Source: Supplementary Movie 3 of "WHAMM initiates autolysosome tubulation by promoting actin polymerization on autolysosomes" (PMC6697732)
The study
The authors starve normal rat kidney (NRK) cells to induce autophagy and study how autolysosomes (autophagosomes fused with lysosomes) are recycled into lysosomes. They ask whether WHAMM, a protein that promotes actin nucleation through the Arp2/3 complex, and branched actin play any part in this.

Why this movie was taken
It belongs to a drug wash-out experiment with CK666, a cell-permeable inhibitor of Arp2/3. In the related experiments 100 µM CK666 was added 4 h into starvation; the exact dose and timing for this movie, and when the wash-out occurred relative to the first frame, are not given in the text available. Single panel, live confocal imaging. LAMP1-mCherry, shown in yellow, marks lysosomal membranes, including lysosomes and autolysosomes; no autophagosome marker is shown, so the two cannot be told apart here. The printed clock runs from 0 to 29 min 30 s over 60 frames, about 30 s apart. Scale bar probably 5 µm (from the matching still figure).

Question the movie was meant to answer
What do the shape and arrangement of LAMP1-positive structures do over time once CK666 is removed?

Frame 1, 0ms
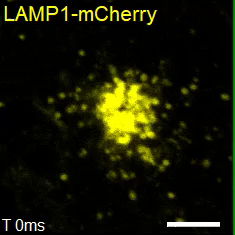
In a starved NRK cell, autophagosomes deliver cytoplasm to lysosomes and fuse with them, forming autolysosomes that digest the cargo but tie up lysosomal membrane. From other work, the cell recovers this membrane by autophagic lysosome reformation: PI(4,5)P2 and clathrin organise membrane buds, kinesin-1 (KIF5B) draws tubules out along microtubules, and dynamin 2 helps cut them into small proto-lysosomes that mature into lysosomes. The study asks whether WHAMM, by activating Arp2/3 to nucleate branched actin on the autolysosome, helps shape these tubules. CK666 inhibits Arp2/3 reversibly, so removing it tests whether membrane shaping resumes when branched actin can form again.

Here most LAMP1-positive membrane is gathered in a dense cluster roughly 5–6 µm across, probably near the nucleus and microtubule-organising centre, with separate round vesicles scattered around it. The cluster probably holds swollen or crowded autolysosomes together with lysosomes, although saturated signal hides whether they are fused or merely packed. Its edge bears a few short, blunt projections, and a few faint thread-like pieces lie farther out, but no long tubule clearly extends from it. That fits membrane held with little tubulation under Arp2/3 inhibition, but one frame without a pre-drug view cannot establish it.

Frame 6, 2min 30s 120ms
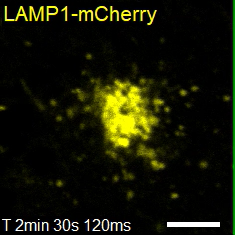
LAMP1-positive membrane stays gathered in the central cluster, while one of the faint threads at its periphery, now a clearer tubule a little under 4 µm long, is carried outward. Its far tip advances roughly 2 µm away from the cluster over the interval and its inner end follows by nearly 3 µm, so the tubule moves as a whole, probably on kinesin along a microtubule, with no net stretching. The net speed is far below a kinesin motor's free pace, suggesting drag or intermittent pulling. No connection to the cluster is visible, so it may be detached or joined outside the focal plane. Because a faint version of similar length existed at the start, it is not evidence of new tubulation after wash-out.

Within the cluster, dark gaps become easier to see between rounded bodies, favouring packed vesicles over one fused mass. Signal also falls in peripheral vesicles, so bleaching or focus drift could reveal these gaps without the cluster dispersing.

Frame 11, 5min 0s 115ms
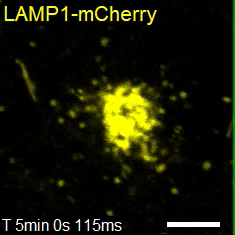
The cell is moving tubular LAMP1-positive membrane along its periphery in bursts. The outer tubule lengthens to nearly 5 µm as its leading tip advances roughly 1.5 µm in the first minute; the tip slips back slightly, then advances again by 5 min, when the tubule measures about 4.5 µm. This supports intermittent pulling, probably by kinesin against drag or an opposing dynein. The tubule also brightens, so some apparent growth may be membrane entering focus.

A second, shorter piece, 2–3 µm long, appears just off the cluster's upper edge at 3 min and lies about 2 µm farther out 30 s later, a motor-like step. By 5 min a round body sits there, so if this is one object it has stalled and rounded up.

At the cluster's lower edge, a satellite group rearranges into curved strands that reach the main mass, and a faint thread about 2 µm long intermittently seems to link the cluster to an outlying vesicle. These could be tubules emerging from autolysosomes, as expected if Arp2/3 is recovering, but neighbouring vesicles could line up this way. No clear scission is visible, and the cluster stays compact. Its signal rises again, so focus drift explains the earlier dimming better than bleaching.

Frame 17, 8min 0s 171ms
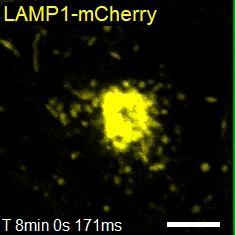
The cell is now remodelling LAMP1-positive membrane at the periphery. The outer tubule kinks near its far end at 5 min 30 s, and the short arm beyond the kink becomes a thin branch that extends in a new direction, giving a fork by 6 min 30 s. Its two arms lengthen into a V, and by 8 min two separate tubules lie apart, one about 4 µm long. Motors probably pulled one membrane along two microtubules until it broke at the bend, perhaps with dynamin 2. The branch can be followed back to the kink, which favours one membrane dividing, so this is the best scission candidate so far. Two overlapping tubules sliding apart would still look similar, and nothing here shows whether branched actin contributed.

At the cluster, the lower strand straightens into a projection about 2 µm long by 6 min 30 s, then becomes shorter and patchier, consistent with retraction, fragmentation or leaving focus. Another tapered strand extends from the upper edge, on the outer tubule's side, by 7 min 30 s and persists. More short, elongated pieces also appear nearby. Tubulation is therefore becoming more plausible, but most membrane remains clustered; the filled gaps reflect stronger, saturated signal and do not demonstrate fusion.

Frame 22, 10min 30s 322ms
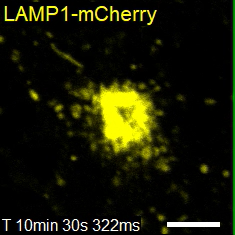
The cell is moving free LAMP1-positive tubules along changing tracks rather than drawing many new ones from the cluster. The outer tubule hooks at its far end by 8 min 30 s, curls by 9 min, then straightens with one end leading back toward the cluster. Its length stays close to 4 µm through the curling, and a gap of roughly 2–3 µm still separates it from the cluster. This supports a detached, flexible tubule, probably turned by dynein or by switching between microtubules, though an out-of-focus link remains possible.

Beside the cluster, an elongated piece leaves the satellite group, travels outward about 2 µm by 9 min 30 s, then stalls and shortens. This may be a tubule rounding up or dividing, but tilting would look similar.

The cluster stays compact. Its upper strand becomes blunter and the lower satellites look rounder, weakening the case for rising tubulation. A central gap widens gradually, suggesting that crowded autolysosomes rearrange without dispersing.

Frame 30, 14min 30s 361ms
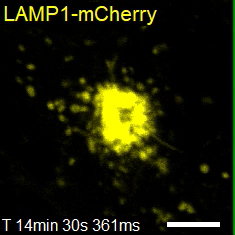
The cell is now drawing thin LAMP1-positive tubules from the cluster itself, the strongest sign so far of active reformation. At 12 min 30 s a bud with a rounded tip rises from the cluster's upper edge. By 13 min it trails a narrow stalk over 2 µm long, which persists and ends in a fork at 14 min 30 s. At the opposite lower edge a straight oblique tubule extends steadily, from about 1.5 µm at 13 min to 3.6 µm at 14 min 30 s. A third strand, about 2 µm long, emerges toward the satellite vesicles by 13 min 30 s. Growth away from a fixed base suits kinesin pulling on an anchored membrane.

Before this, the outer tubule slides inward by about 1.7 µm in 30 s with its length unchanged near 4 µm, strengthening the case that it was detached and probably carried by dynein. It touches the cluster by 11 min 30 s, and only a stub shows at 12 min while its outer end keeps moving in, so it probably slid into or over the cluster, by docking, fusion or overlap. The upper stalk rises within about 1 µm of that stub and could be this membrane re-emerging; the oblique tubule has no such precursor.

The cluster stays compact, and no scission is clear. The timing fits returning Arp2/3 activity, but actin is not shown.

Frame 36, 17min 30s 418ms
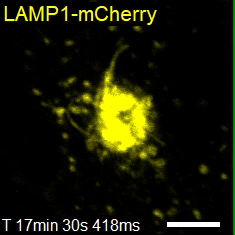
The cell now has three LAMP1-positive tubules radiating from the cluster, so membrane is being drawn out at several sites, although they behave differently. The upper stalk keeps its fork and length until 15 min; then one arm gains roughly 1.5 µm within a minute while the other shrinks into the base. Its end meets a vesicle that was already lying there. It then holds near 4.5 µm while its base thickens and brightens, and by 17 min 30 s its tip bends sideways past the vesicle. Growth followed by a stall suggests kinesin pulling until membrane tension or contact with the vesicle stops it; the bend may mark a curved microtubule. The broad base favours membrane supply from autolysosomes in the cluster.

On the side facing the satellite vesicles, the strand lengthens to nearly 4 µm by 15 min 30 s and nearly 5 µm by 16 min 30 s, reaching a vesicle group. It is straight until 17 min, then bows with its outer end drawn back, as if its pull or attachment had slackened. The oblique tubule shortens to under 2 µm without visibly releasing a fragment, consistent with retraction or focus loss. Tubulation is clearer, but scission into proto-lysosomes is not.

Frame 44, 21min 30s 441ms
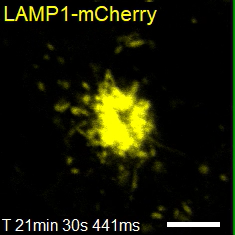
The cell now appears to cut a tubule drawn from the cluster, completing a step missing until now. The upper tubule resumes growing to nearly 6 µm along its curve by 19 min, its far end looped; in other starved cells, LAMP1 tubules over 5 µm were very rare (PMC8632344). It thins near that end at 19 min 30 s and is clearly broken by 20 min. By 21 min a second gap separates the remaining stalk from a middle piece, which has moved outward. The detached pieces persist beyond a roughly 2 µm dark gap, while the base remains as a short, two-legged stub. Fragments held in line along the former tubule favour scission over simple retraction, probably by dynamin 2 on membrane stretched by kinesin; focal tilt could still hide thin links. These pieces are plausible proto-lysosomes, but their maturation is not shown.

Elsewhere, the oblique tubule regrows to about 4 µm, mostly in one 30 s step before 19 min 30 s. A separate bent tubule directly below the cluster becomes clear at 20 min 30 s and reaches about 3.5 µm by 21 min 30 s. The bowed strand persists until 20 min, then becomes shorter and branched. The cluster thus supports repeated extension and breakage, consistent with recovered Arp2/3 activity but without showing actin's role.

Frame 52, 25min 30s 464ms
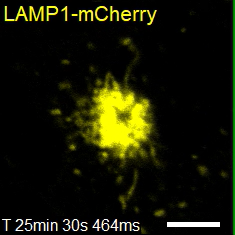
The cell now handles LAMP1-positive tubules at both ends of the cluster, and a second scission candidate appears. The oblique tubule fades by 23 min. The separate tubule directly below the cluster lengthens and joins a patchier strand beside it, making a narrow U by 23 min to 24 min with both arms directed toward the cluster. By 25 min the patchy arm is gone. The remaining piece, about 4 µm long with a thickened tip, still has a dim neck at 25 min, but by 25 min 30 s about 1 µm of dark space separates it from the cluster. This fits a curved or doubled-back tubule cut near its base, although two neighbouring tubules meeting at their tips would look similar and focal tilt could hide a neck.

Above, the detached pieces gather into a compact body by 23 min 30 s. A thin, curved tubule becomes visible from it at 24 min and reaches the cluster by 25 min 30 s, beside the persistent two-legged stub, while the body itself dims. Dynein may be drawing this membrane inward, perhaps toward refusion, or a hidden link may be entering focus. The second possibility makes the earlier scission less certain. The cluster remains compact, with tubules still remodelling at its edge.

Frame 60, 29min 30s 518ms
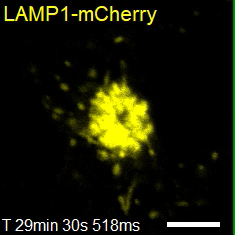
The cell leaves separate LAMP1-positive pieces around a still-tubulating cluster, strengthening the case for scission. Above it, the long curved tubule loses its middle by 27 min; a distal vesicle remains about 4 µm out, while the inner stalk shortens and becomes beaded. This favours a break over the inward return suggested earlier, although the middle may have left focus. The neighbouring two-legged stub becomes a single short stalk that persists.

The lower tubule stays apart from the cluster for four more minutes, and the gap widens from about 1 µm to nearly 2 µm, supporting detachment. It shortens slightly to about 3.5 µm, folds into a V and barely advances at its far end, perhaps held on two microtubules or by opposing motors. On the satellite side, a strand about 2 µm long becomes distinct by 27 min 30 s and persists.

Over the movie, membrane that began mostly clustered develops several tubules and probable fragments, as expected if Arp2/3 recovers. The cluster never disperses. Separate vesicles around it roughly halve from about 55 at 8–12 min, perhaps by joining it or leaving focus, with bleaching hiding some. No fragment is shown maturing into a lysosome, and without actin or an unwashed control here, the link to branched actin remains inferred.

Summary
In starved cells, autolysosomes tie up lysosomal membrane, and the cell recovers it by budding tubules, pulling them out along microtubules and cutting them into proto-lysosomes. The study asks whether branched actin, made by WHAMM and Arp2/3, helps shape that membrane. After CK666 wash-out, this cell starts with most LAMP1 membrane in a compact, probably perinuclear cluster among round vesicles. Early activity is mainly peripheral: one apparently free tubule, 4–5 µm long, moves outward in bursts to 5 min, kinks, forks or separates by 8 min, then slides inward to touch the cluster by 11 min 30 s, probably carried by kinesin and dynein. A shorter piece also moves away from the cluster's edge at 3–4 min. From 12 min 30 s, thin tubules clearly extend from the cluster; three radiate from it by 15 min 30 s, and the upper one reaches nearly 6 µm by 19 min. It appears to break between 19 min 30 s and 21 min. A separate tubule below the cluster looks detached by 25 min 30 s and lies folded in a V at the end. The cluster persists throughout, while separate vesicles around it become fewer.

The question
Partly. After CK666 removal, LAMP1 membrane goes from a cluster with blunt edges (0 min) to one that repeatedly extends, retracts and probably sheds tubules. Emergence is clearest from 12 min 30 s to 17 min 30 s, above all in the oblique tubule that grows from about 1.5 to 3.6 µm between 13 min and 14 min 30 s; probable scission is best supported at 19 min 30 s to 21 min 30 s, and at 25 min 30 s to 29 min 30 s. The central cluster hardly changes, staying 5–6 µm across, but separate vesicles fall from about 55 at 8–12 min to roughly half by the end, part of which may be bleaching or focus. A faint thread already present at 0 min means tubulation did not start from nothing. Focus changes could hide necks, and autolysosomes cannot be told from lysosomes. Without actin, a pre-wash-out view or an unwashed control, recovery through Arp2/3 is consistent but unproven.

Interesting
Some detached tubules stay elongated for minutes, as the outer one does until about 11 min 30 s and the V-shaped one from 25 min 30 s to the end, whereas the pieces released above the cluster gather into a compact body within about four minutes. Opposing motors or a membrane coat might stop the first kind rounding up. Confidence is moderate. Image microtubules alongside LAMP1 in three dimensions, then acutely inhibit dynein or kinesin-1.

The cluster's upper edge yields projections repeatedly (7 min 30 s, 12 min 30 s onward, 21 min 30 s, 29 min 30 s). This could be a lasting budding domain or simply a favoured microtubule track. Confidence is low to moderate, since the cluster shifts. Map emergence sites in many cells with PI(4,5)P2, clathrin, WHAMM and microtubule markers.

A dimmer gap of roughly 1 µm sits near the middle of the cluster from the first frame to the end, while tubules come and go around it. It could be the lumen of a large autolysosome, or the centrosome ringed by vesicles. The gap is fairly certain; its identity is not. Label the centrosome and an active lysosomal protease.

